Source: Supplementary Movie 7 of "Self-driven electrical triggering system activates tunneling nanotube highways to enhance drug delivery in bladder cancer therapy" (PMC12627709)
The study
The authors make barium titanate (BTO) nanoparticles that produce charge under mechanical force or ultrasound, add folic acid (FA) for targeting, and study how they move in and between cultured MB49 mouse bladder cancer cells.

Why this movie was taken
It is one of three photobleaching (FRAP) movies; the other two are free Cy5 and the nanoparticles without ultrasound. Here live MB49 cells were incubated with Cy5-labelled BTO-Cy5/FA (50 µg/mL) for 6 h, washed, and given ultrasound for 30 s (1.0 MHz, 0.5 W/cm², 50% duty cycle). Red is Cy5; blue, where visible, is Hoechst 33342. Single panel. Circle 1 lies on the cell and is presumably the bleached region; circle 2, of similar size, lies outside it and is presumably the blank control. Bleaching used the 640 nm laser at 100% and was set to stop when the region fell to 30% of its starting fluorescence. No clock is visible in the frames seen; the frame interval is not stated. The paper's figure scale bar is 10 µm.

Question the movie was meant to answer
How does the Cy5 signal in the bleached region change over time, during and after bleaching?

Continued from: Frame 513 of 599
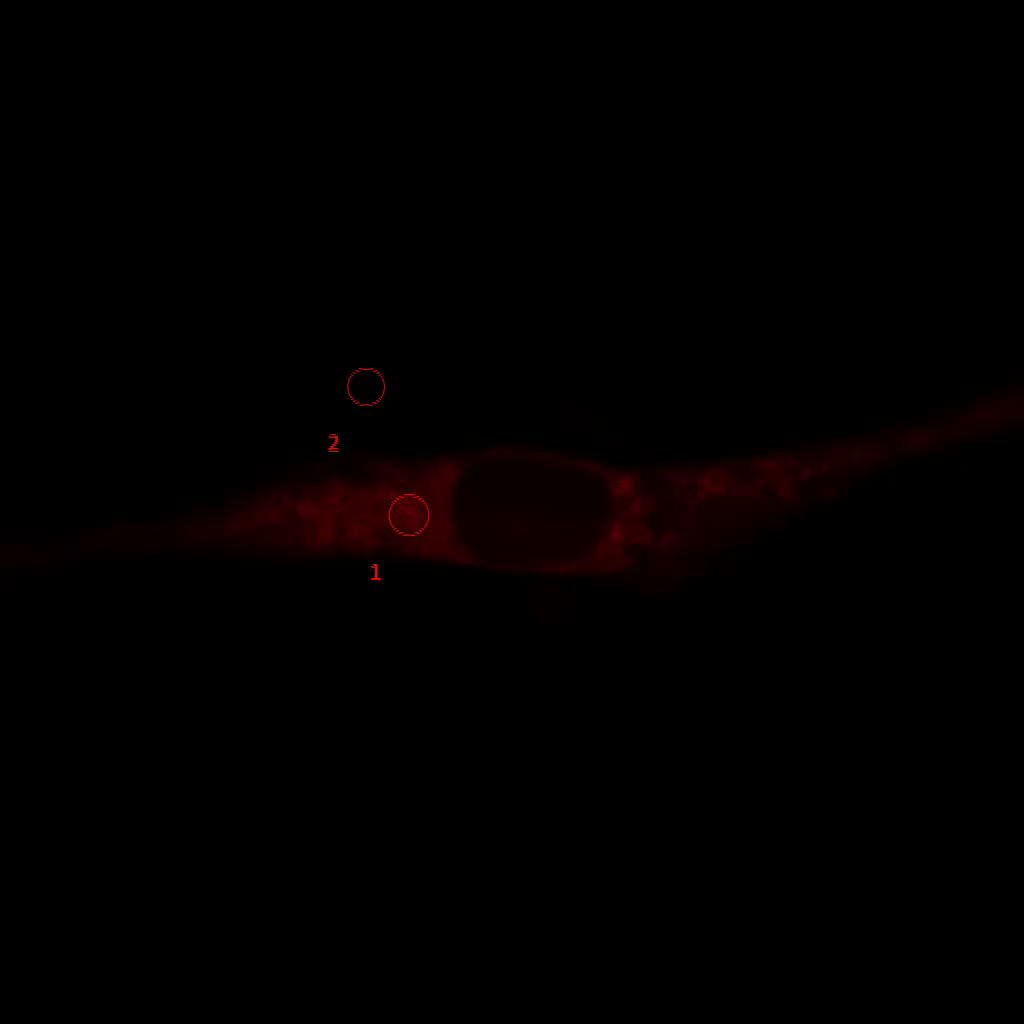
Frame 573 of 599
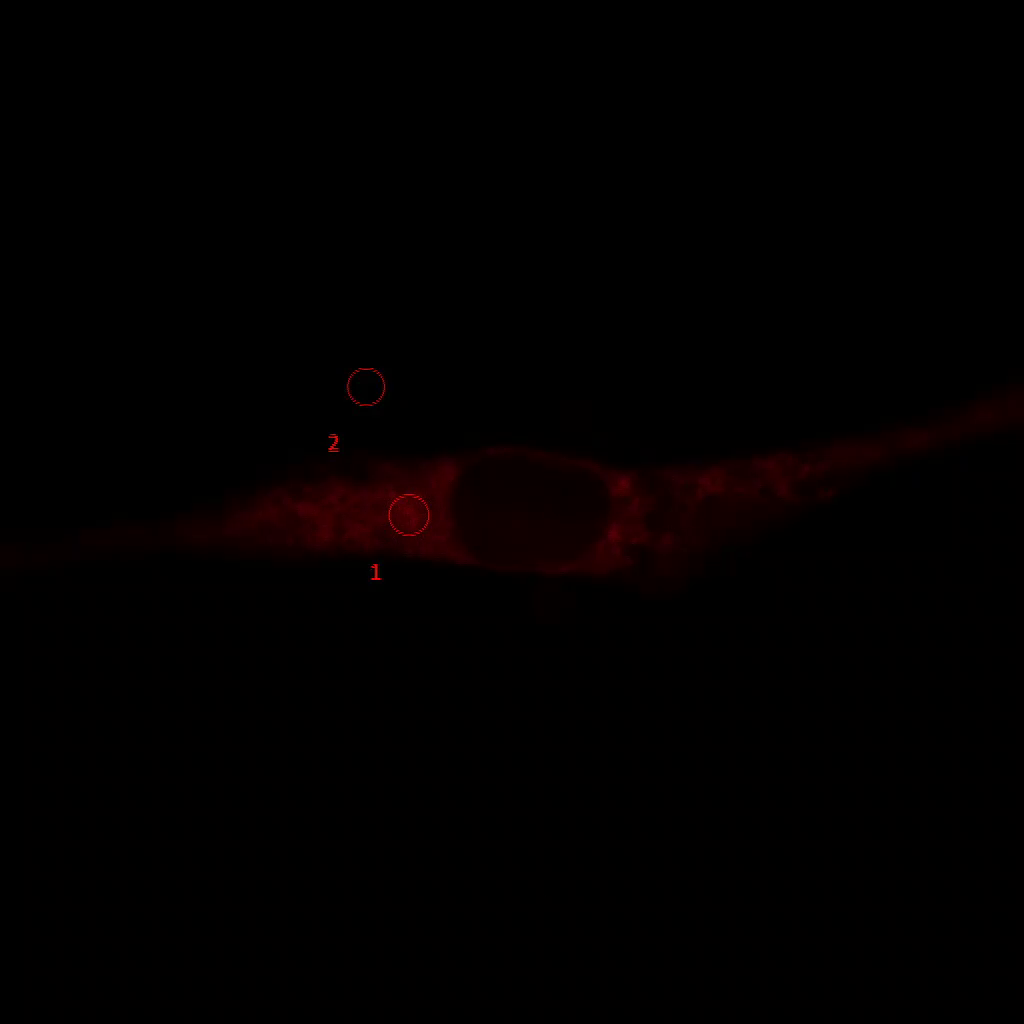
The bleached patch has reached a plateau, holding about its full starting Cy5 signal with a change of only about 1%. It stays mottled and remains distinctly brighter than the cytoplasm beside it, by about half, against roughly a sixth before bleaching. The surround holds at about 80% of its own start, and the neighbouring clump dims by another few per cent as its brightest spots soften. A patch that keeps such an excess is probably holding label in slowly moving structures as well as exchanging a mobile pool; the total in this plane is slowly falling, from photofading, focus or label leaving.

Across the nucleus, the perinuclear clusters keep their shapes, spacing and the label-poor gaps between them while dimming slightly. The small spot that seemed to blur at frame 513 remains in place and only flickers faintly, which further argues against release there. These clusters have now kept their arrangement well after the patch refilled, so a pool mobile enough to repopulate the patch probably coexists with label confined in crowded vesicles or particle aggregates. The cell outline does not visibly change.

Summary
This MB49 cell holds Cy5-labelled BTO/FA label throughout its cytoplasm as clumps and haze, while the nucleus largely excludes it. The clumps are probably endocytic vesicles or particle aggregates, though dye held in mitochondria is not excluded. With no clock, timing is by frame only. Bleaching cuts the patch to about 55% of its signal between frames 5 and 15. The patch then declines slowly with the cytoplasm around it to about 28% near frame 150. Meanwhile brightening moves outward: the neighbouring clump peaks near frame 27, the tapering process near 52 and the far-side clusters, up by about a third, near 123. Recovery starts abruptly near frame 157, just after the patch has bottomed near the 30% stop level, so bleaching probably ran until then. The patch reaches 48% at 181, about 66% at 235, 82% at 335, 92% at 441 and its full starting level by about 513, where it stays. The surrounding cytoplasm recovers only to about 80%, and the far-side clusters keep their arrangement but end well below their start. A mobile pool probably refills the patch, while other label stays confined. The cell outline shows no visible damage.

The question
The movie answers this well for direction and extent. Displayed Cy5 in the bleached region falls quickly (frames 5–15), then slowly (to about 150), turns up sharply near 157, and climbs to about 100% of its start by 513. These are displayed brightnesses, so they are not a calibrated mobile fraction, and without the frame interval there is no rate. Matching its surround (by about 235) is the part most easily read as exchange; the later excess over the surround needs accumulation, internal movement or focus change. Because bleaching apparently continued for some 150 frames and drained the neighbours, this is not a brief-bleach FRAP. In the companion movies, one cell each, bleaching takes about 20 frames. The no-ultrasound particle cell then regains about 80% and the free-Cy5 cell about 36% by the last frame. This unequal bleaching, with no replicates, prevents attributing the difference to ultrasound.

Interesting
First, brightening spreads outward ahead of the fading and crosses to the far side of the nucleus. Light-triggered release of quenched dye would fit: mitochondria loaded with a cationic dye brightened and then faded under light in HeLa cells (PMC8161535). Confidence is low to moderate, since focus tilt or vesicle movement could contribute. Test with a mitochondrial marker, lower laser power, and Cy5 lifetime imaging.

Second, after bleaching the drained side gains label while the far side loses it, yet the far-side clusters keep their arrangement. A mobile pool may pass around the nucleus and coexist with confined label. Confidence is moderate for confinement, low for the transfer. Test with z-stacks, endosome and lysosome markers, and bleaching of a single cluster.

Third, the patch ends about 1.5 times as bright as its surround, compared with about 1.2 times before bleaching. Labelled structures may have collected or drifted into it. Confidence is moderate that the excess is real, low for its cause. Test with single-vesicle tracking, drift-corrected stacks, microtubule depolymerisation, and electron microscopy to check whether Cy5 still marks BTO.

